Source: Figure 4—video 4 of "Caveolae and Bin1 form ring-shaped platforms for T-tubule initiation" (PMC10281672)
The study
T-tubules are invaginations of the muscle cell plasma membrane needed for excitation-contraction coupling. The authors use super-resolution light microscopy, electron microscopy and live imaging of cultured human and mouse myotubes to study how T-tubules begin to form, and what caveolae, caveolin-3 and the membrane-bending protein Bin1 do in it.

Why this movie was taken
It is one of two live recordings of Bin1 dynamics, made alongside similar recordings of caveolin-3-GFP. It shows the surface of a differentiated human myotube expressing Bin1-GFP. Green is Bin1-GFP, the only marker shown; brighter means more Bin1-GFP signal. Single panel, spinning-disk microscope with a super-resolution module, 100x objective, 37 °C. One image every 10 s; no clock is visible in the first and last frames. Many file frames are repeats, so file frame number is not a direct count of time. Scale bar 1 µm.

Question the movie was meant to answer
How do Bin1-GFP-labelled structures at the myotube surface behave over time, in shape, position and brightness?

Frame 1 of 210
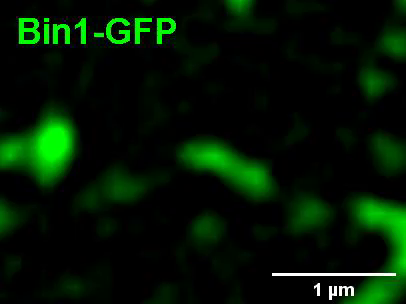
The plasma membrane of this differentiated human myotube is where T-tubules start, as inward tubes that in mature muscle carry the action potential to the calcium-release machinery. Bin1 is a membrane-bending N-BAR protein. From other work, its muscle isoform binds phosphoinositides, particularly PI(4,5)P2, through an extra basic stretch, assembles on curved membrane and can draw it into tubules when expressed in cells. Caveolin-3, the muscle caveolar protein, is the suspected partner but is not labelled here, so caveolae cannot be placed. The recording asks whether Bin1 assemblies are fixed scaffolds or keep growing, bending, moving and exchanging protein.

At the start, Bin1 is already concentrated in discrete assemblies, with little signal on the membrane between them. They range from faint puncta about 0.3 µm across to a gently curved rod nearly 1 µm long, a thick arc cut off by the field edge that could be part of a ring, and a very bright body joined to a dimmer arm. The rod and arc probably mark Bin1-coated tubules lying along the surface; the puncta could be small assemblies or tubules seen end-on. The bright body holds the most Bin1-GFP, perhaps several overlapping tubules or a dense patch from which new ones could extend. One frame cannot show which are growing.

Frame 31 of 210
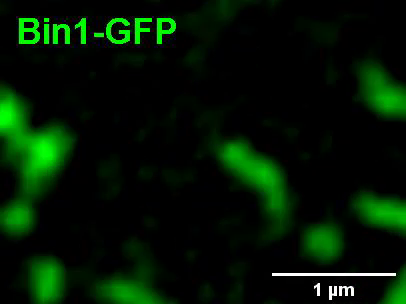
Bin1 assemblies are being remodelled within what is probably about a minute, so these are not fixed scaffolds. The central rod straightens and shifts by roughly 0.2 µm, then its lower end gains a curved extension toward the neighbouring punctum. A faint strand bridged that gap just before, so Bin1 may have loaded onto a thin membrane tubule already there; a bending rod or new tubule growth could look similar. That punctum also brightens and moves away from the rod, then dims partly, consistent with Bin1 gain and loss or movement in depth.

The very bright body loses its peak and lengthens into a slanted bar with a short leg, while its original dimmer arm fades. It then gains contacts: a separate assembly that appeared at the field edge touches it about 10–20 s later, and a new spot joins below its leg. Its branched outline therefore comes partly from Bin1 structures arriving or assembling beside it, not only from tubules hidden in the bright body. Some faint puncta vanish while short rods and spots appear elsewhere, by assembly or by entering the focal plane. The assemblies move in different directions, so whole-cell drift alone cannot explain this. The thick arc's visible bend is gone, through breakage or by leaving the field.

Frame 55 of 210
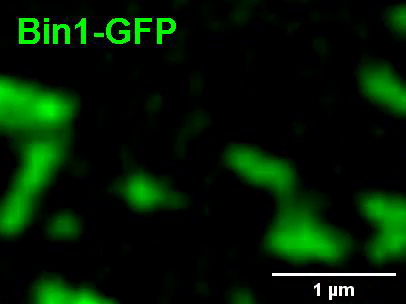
Bin1 assemblies keep forming, joining and losing contact over what is probably less than a minute. The central rod drops its curved extension in one step, so that link was short-lived. In the same step a small Bin1 spot appears near where its tip had been, beside the neighbouring punctum. It could be a fragment left by the extension or a new assembly. Spot and punctum then merge into a bar about 0.7 µm long, and a dim bridge rejoins the bar to the rod. Repeated contact here suggests a flexible membrane connection that gains and loses Bin1, though tilting out of focus could also hide and reveal it.

On nearly empty membrane, a faint patch becomes a compact punctum and later bears short side projections, as expected if Bin1 gathers first and tubules then emerge. Arrival from another depth remains possible. The branching body resolves into a rod about 0.8 µm long beneath a separate bright bar, strengthening the case for overlapping tubules.

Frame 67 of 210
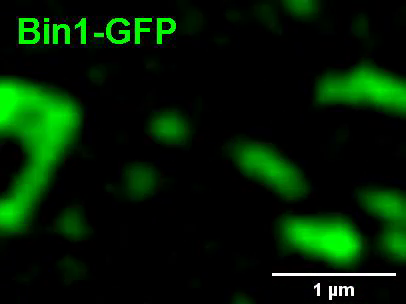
Bin1 assemblies separate, bend and join within probably a few tens of seconds. The bridge from the central rod to the neighbouring bar disappears first. The rod persists, while the bar curls into a shallow U and then compacts, brightening at one end. Bin1 drawn in from the bridge or recruited from the cytosol could explain this, as could the bar folding over itself.

The rod and bar of the branching body fuse into a continuous angled hook around a Bin1-poor space, more like linked tubules than merely overlapping ones. It may be part of a ring, but the field edge hides the rest. Another rod reaches about 0.35 µm farther in the last step, by growth, sliding or Bin1 loading.

The punctum that had sprouted projections loses them and dims, so it was not a steadily growing tubule source. Just above it, a faint patch condenses into a new punctum, again consistent with local Bin1 assembly, though a change in depth remains possible.

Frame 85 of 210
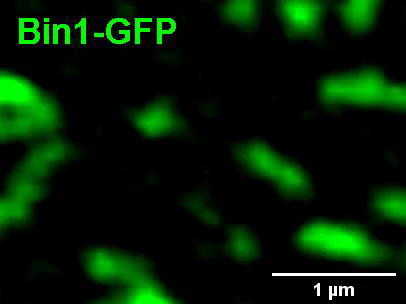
Bin1 assemblies come apart over probably about 30 s. The angled hook's corner gains Bin1 while its lower arm narrows at the junction and dims. In the last step the arm is nearly or fully separate, uneven and bead-like, and the upper part is a rounded loop around a Bin1-poor centre. Membrane fission or local Bin1 loss along an intact tubule could both explain this; the link was at least not stable.

The bar beside the central rod first extends a tapered tail toward the middle of the field, then loses it and tapers at its opposite end. A small punctum is left near the old tail tip, probably a shed fragment or still-coated part of the tail.

The dim punctum that had lost its projections disappears. Its newer neighbour fades, then brightens with short pointed projections, so Bin1 loading here is reversible, unless depth changes. The central rod barely moves, a relatively stable assembly that argues against whole-cell drift. At the field edge below the hook, a low arch becomes two-lobed and then reaches inward as a curved rod over the three steps, so it is probably a flexible tubule swinging or growing into view rather than a new assembly. Several puncta also appear along the opposite edge.

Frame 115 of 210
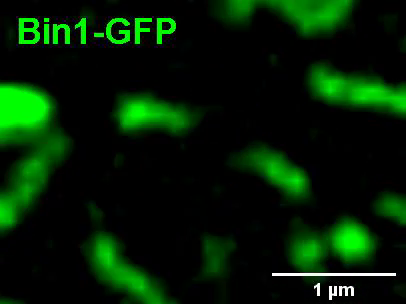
Bin1 assemblies keep exchanging protein and changing shape, over probably about 50 s, while the central rod persists with only slight bending. The bead-like arm rejoins the rounded loop early and stays joined, though the junction is thin again by the end. This favours temporary Bin1 loss along an intact tubule over fission, although separation and re-fusion remain possible. The loop brightens strongly and its Bin1-poor centre fills in, by recruitment or by tubules overlapping.

The punctum with pointed projections becomes two-lobed, then loses its larger lobe. In that same step a faint strand appears just beside the remaining spot, and one step later a rod about 0.6 µm long lies along that direction. Bin1 probably loaded onto a thin tubule, though rapid growth could look the same.

The bar beside the central rod compacts into a round spot, by shortening or by tilting end-on, and a second punctum later appears beside it. At the field edge, an arc briefly surrounds a Bin1-poor space, suggesting that Bin1 can also form ring-like assemblies, but part of it is hidden.

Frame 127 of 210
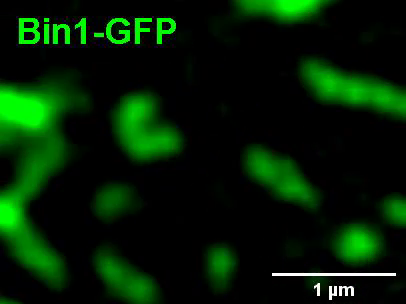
Bin1-coated membrane keeps branching and bending over probably about 20 s. The arm below the bright loop gains a short spur at its bright lower end, and one step later the spur is about 0.7 µm long. This stepwise lengthening from a Bin1-rich node is among the clearest signs so far of tubule extension, though Bin1 spreading along an existing tubule, or a tubule swinging into view from beyond the field edge, would look similar.

The recently formed rod near the loop curls into a hook, then opens toward a different side, so the underlying tubule is probably flexible and anchored at few points.

Bin1 also condenses locally: a faint strand gives way to a punctum in the same gap, and a dim patch near the central rod becomes compact and brighter. Meanwhile the punctum beside the round spot dims, still touching it, and then vanishes, by Bin1 loss, merging or a depth change. The central rod again persists.

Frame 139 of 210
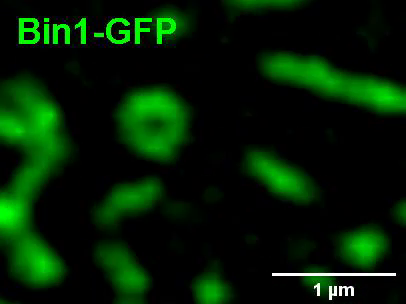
Bin1 builds a complete ring, apparently the first seen whole inside the field, over probably about 20 s. The curled rod beside the bright loop first bends into a deep U, then closes around a Bin1-poor centre, about 0.6 µm across. Its path is clearly longer than the original hook, so bending alone is unlikely; Bin1 probably also coated more membrane, either an elongating, curling tubule or a circular rim already there. Such a ring could serve as a base for tubules, but none visibly emerges yet.

Just below, the compact punctum becomes a rod about 0.5 µm long, then swings to a new angle, by growth or by tilting into the focal plane. The long rod at the field edge reaches about 0.3 µm farther inward, through extension or sliding.

Remodelling also reverses: the bright loop loses its peak and opens into dimmer strands, and the spur shortens into a rounded knob, so its earlier extension was not sustained. The central rod persists.

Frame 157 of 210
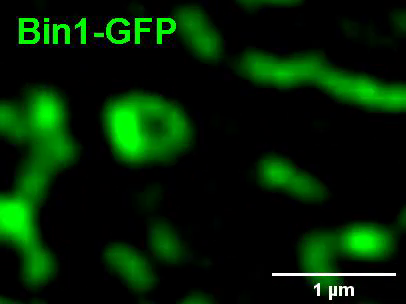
The Bin1 ring persists for probably about 30 s, gains Bin1 and becomes strongly lopsided. Its Bin1-poor centre partly fills and then reopens, while Bin1 first builds up at one corner and then along one whole side as a dense bar. The ring widens to about 0.7 µm and its total signal rises by about half, with the rest of the rim staying dimmer. This is probably local recruitment, since sliding along the rim would not raise the total, though a second tubule stacking on the rim or part of the ring rising into focus could look similar. No tubule visibly leaves the bright side.

The rod below the ring breaks into two faint spots, leaving one short rod, so Bin1 was lost or the tubule left focus. Conversely, the round spot beside the central rod joins a neighbouring punctum through an arch in one step, and the arch then dims while both ends remain, as with temporary Bin1 loading on a linking tubule. The long edge rod hooks at its tip and then unfolds, ending roughly 0.15 µm farther inward and nearly meeting a punctum that has become a rod. The central rod persists but its coat becomes uneven.

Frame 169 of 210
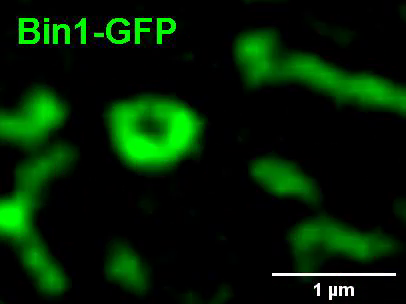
Bin1 spreads around the ring over probably about 20 s instead of staying on one side. The dense bar first lengthens into a crescent, then Bin1 is high along the adjoining and opposite sides while the starting side dims. The ring widens to roughly 0.75 µm with an open centre, so the membrane rim seems to outlast any one pattern of coating. Its total Bin1 signal rises by at least a third, so sliding of Bin1 along the rim or rotation of the ring cannot be the whole explanation; recruitment from the cytosol is likely, though the ring rising in focus could contribute. Other assemblies nearby do not brighten with it. No tubule clearly emerges.

The round spot beside the central rod loses its peak as the link to its neighbour refills, leaving one dimmer hook. This strengthens the case for a persistent tubule that Bin1 leaves and reloads.

The long edge rod's tip thickens into a short crossbar as the rod it nearly met fades, by merging or by separate Bin1 loss. Elsewhere, the bright loop's remnant separates from the arm below, whose knob lengthens again by roughly 0.15 µm. The central rod persists.

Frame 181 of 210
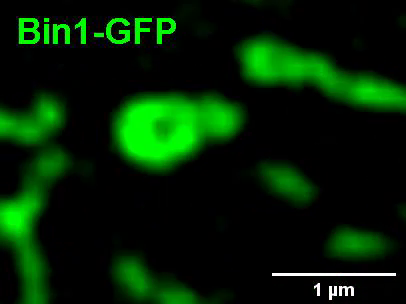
The Bin1 ring now carries a side protrusion, the first clear support here for a ring acting as a base for tubules. Over probably about 20 s, Bin1 first evens out around an oval rim about 0.8 µm long that comes to a slight point on one of its most Bin1-rich sides. One step later a blunt lobe reaches about 0.35 µm outward from that side. A Bin1-coated tubule probably began to extend there, although a separate assembly docking or rising into focus could look the same. The ring body is then about 0.7 µm wide, its centre narrows and its opposite side brightens. Its Bin1 signal rises by at least a fifth over the interval even without the lobe, so the rim did not give up Bin1 on balance to build it; fresh recruitment or tilting could explain this.

The hook beside the central rod loses its bent arm in one step, leaving a short straight rod, so that link has again shed Bin1 or left focus. The central rod shortens and dims but persists. The knobbed arm becomes a smoother strand reaching the field edge, consistent with further extension or sliding.

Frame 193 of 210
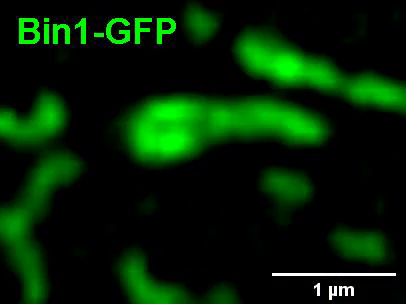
The Bin1 ring extends its side lobe into a tubule, the strongest evidence so far that a ring can act as a base for tubule formation. In two steps, probably about 20 s, the tip advances from roughly 0.35 to 0.75 and then about 1 µm from the rim while its base stays attached. This continued advance makes docking of a separate assembly less likely, though Bin1 could still be coating an unlabelled tubule already there. The coat is uneven at first, then smoother as the far end bends.

Meanwhile the ring contracts slightly, its centre closes to a slit and the side opposite the tubule dims. The ring loses at least a quarter of its Bin1 signal while the tubule's more than doubles, and their sum stays within about 5%. This balance favours Bin1 moving from ring to tubule, perhaps with membrane. Independent loss from the ring and recruitment to the tubule could balance by chance, and tilting could also narrow the ring.

Elsewhere, two pieces at the field edge join into a continuous curve, and the branched arm's bright node dims as its upper strand becomes more continuous, with a net loss of Bin1 there. The short rods nearby stay in place, so whole-cell drift cannot explain the extension.

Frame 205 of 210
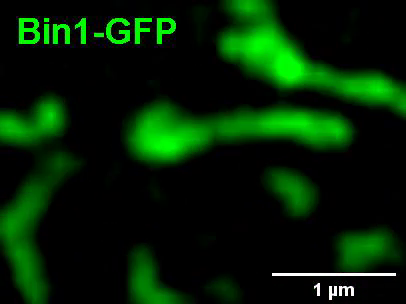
The tubule stays attached to its ring and lengthens further, which strengthens the reading that the ring is its base. Over probably about 20 s, its tip hardly moves at first, then advances by roughly 0.15 µm, leaving it about 1.1 µm long. This is slower than the earlier growth.

Meanwhile the ring loses its Bin1-poor centre and becomes a compact body, brightest on one side. In the first step Bin1 evens out along the tubule, and the tubule gains signal as the ring loses it, as expected if coat passes outward. In the second step both dim, and their combined signal falls by nearly a fifth while other assemblies do not dim overall, so Bin1 is now being lost from the pair or part of it is leaving focus. The tubule's coat thins most near the base but stays strong farther out. The tubule may be narrowing into a neck there; local Bin1 loss or tilting could look similar. The junction remains continuous, so there is no sign of fission.

The neighbouring edge assembly thickens at its inner end, then forks into two short arms, probably by branching, although an overlapping tubule could enter focus. A nearby punctum fades as the fork appears. The short rod below the tubule curls, then shortens.

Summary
Bin1, a membrane-bending N-BAR protein, marks curved membrane at the myotube surface, where T-tubules begin. Counting distinct images gives probably about 6 min in total. Bin1 started as puncta, rods and a very bright body with an arm (frame 1). For roughly the first 3.5 min its assemblies bent, branched, joined and separated between 10 s images (frames 31–127), and links vanished and returned along similar paths, as if flexible tubules lost and regained their coat. Near 4 min, a curled rod closed into a ring about 0.6 µm across (frame 139). Over the next minute the ring widened to 0.7–0.8 µm, its bright side shifted, and its Bin1 signal at least doubled (frames 157–181), while most other assemblies did not brighten. At about 5 min it gained a side lobe (frame 181), which became an attached tubule about 1.1 µm long within roughly 40 s, while the ring shrank, its centre filled in and its Bin1 signal fell by about half (frames 193–205). Bin1 probably shaped or stabilised this tubule, but membrane was not labelled.

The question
Bin1 structures are dynamic rather than fixed. They change shape, brightness and connections within 10–20 s, and some appear or disappear (frames 31–127). A ring forms (139), gains Bin1 as its bright side shifts (157–169), and a tubule extends from it (181–205). The central rod is longer-lived, although it shortens, dims and ends about 0.5 µm from its starting position. The movie answers the descriptive question clearly within this small field. It answers the mechanism only partly: Bin1 recruitment, membrane growth and movement in depth look alike, only one complete ring is seen, and neither caveolae nor connection to the outside medium is shown. The study's other Bin1-GFP recording supports the sequence: an open arc closes into a ring, Bin1 concentrates on one side, and tubules extend from that side.

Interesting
1. The ring first gathers Bin1, then loses it as its tubule grows; for about 30 s the ring's loss and the tubule's gain nearly cancel, and only later do both dim (frames 139–205). This favours the rim as a source of Bin1, and perhaps of membrane, although tilting or separate loss and recruitment remain possible. Confidence is moderate. In the study's other Bin1-GFP recording a ring keeps its open centre while tubules extend, so closing the ring may not be required. Fast volumetric imaging with a membrane dye, plus photoactivated Bin1 on the rim, would show whether material moves outward.

2. Links near the central rod disappear and return in similar places (frames 31–55 and 157–181). Bin1 may leave and reload onto a persistent tubule. Confidence is moderate. Two-colour imaging with an extracellular membrane dye would show whether the tubule survives, and FRAP would measure exchange.

3. The tubule's tip advances about 0.4 then 0.25 µm per 10 s, then only about 0.1 µm per 10 s as its coat finally thins near the ring (frames 181–205). Membrane or Bin1 supply, tension or a forming neck could limit growth. Confidence in the slowing is moderate, and in its cause low. Faster imaging of many rings, osmotic changes in tension, and correlative electron microscopy of the neck could separate these.

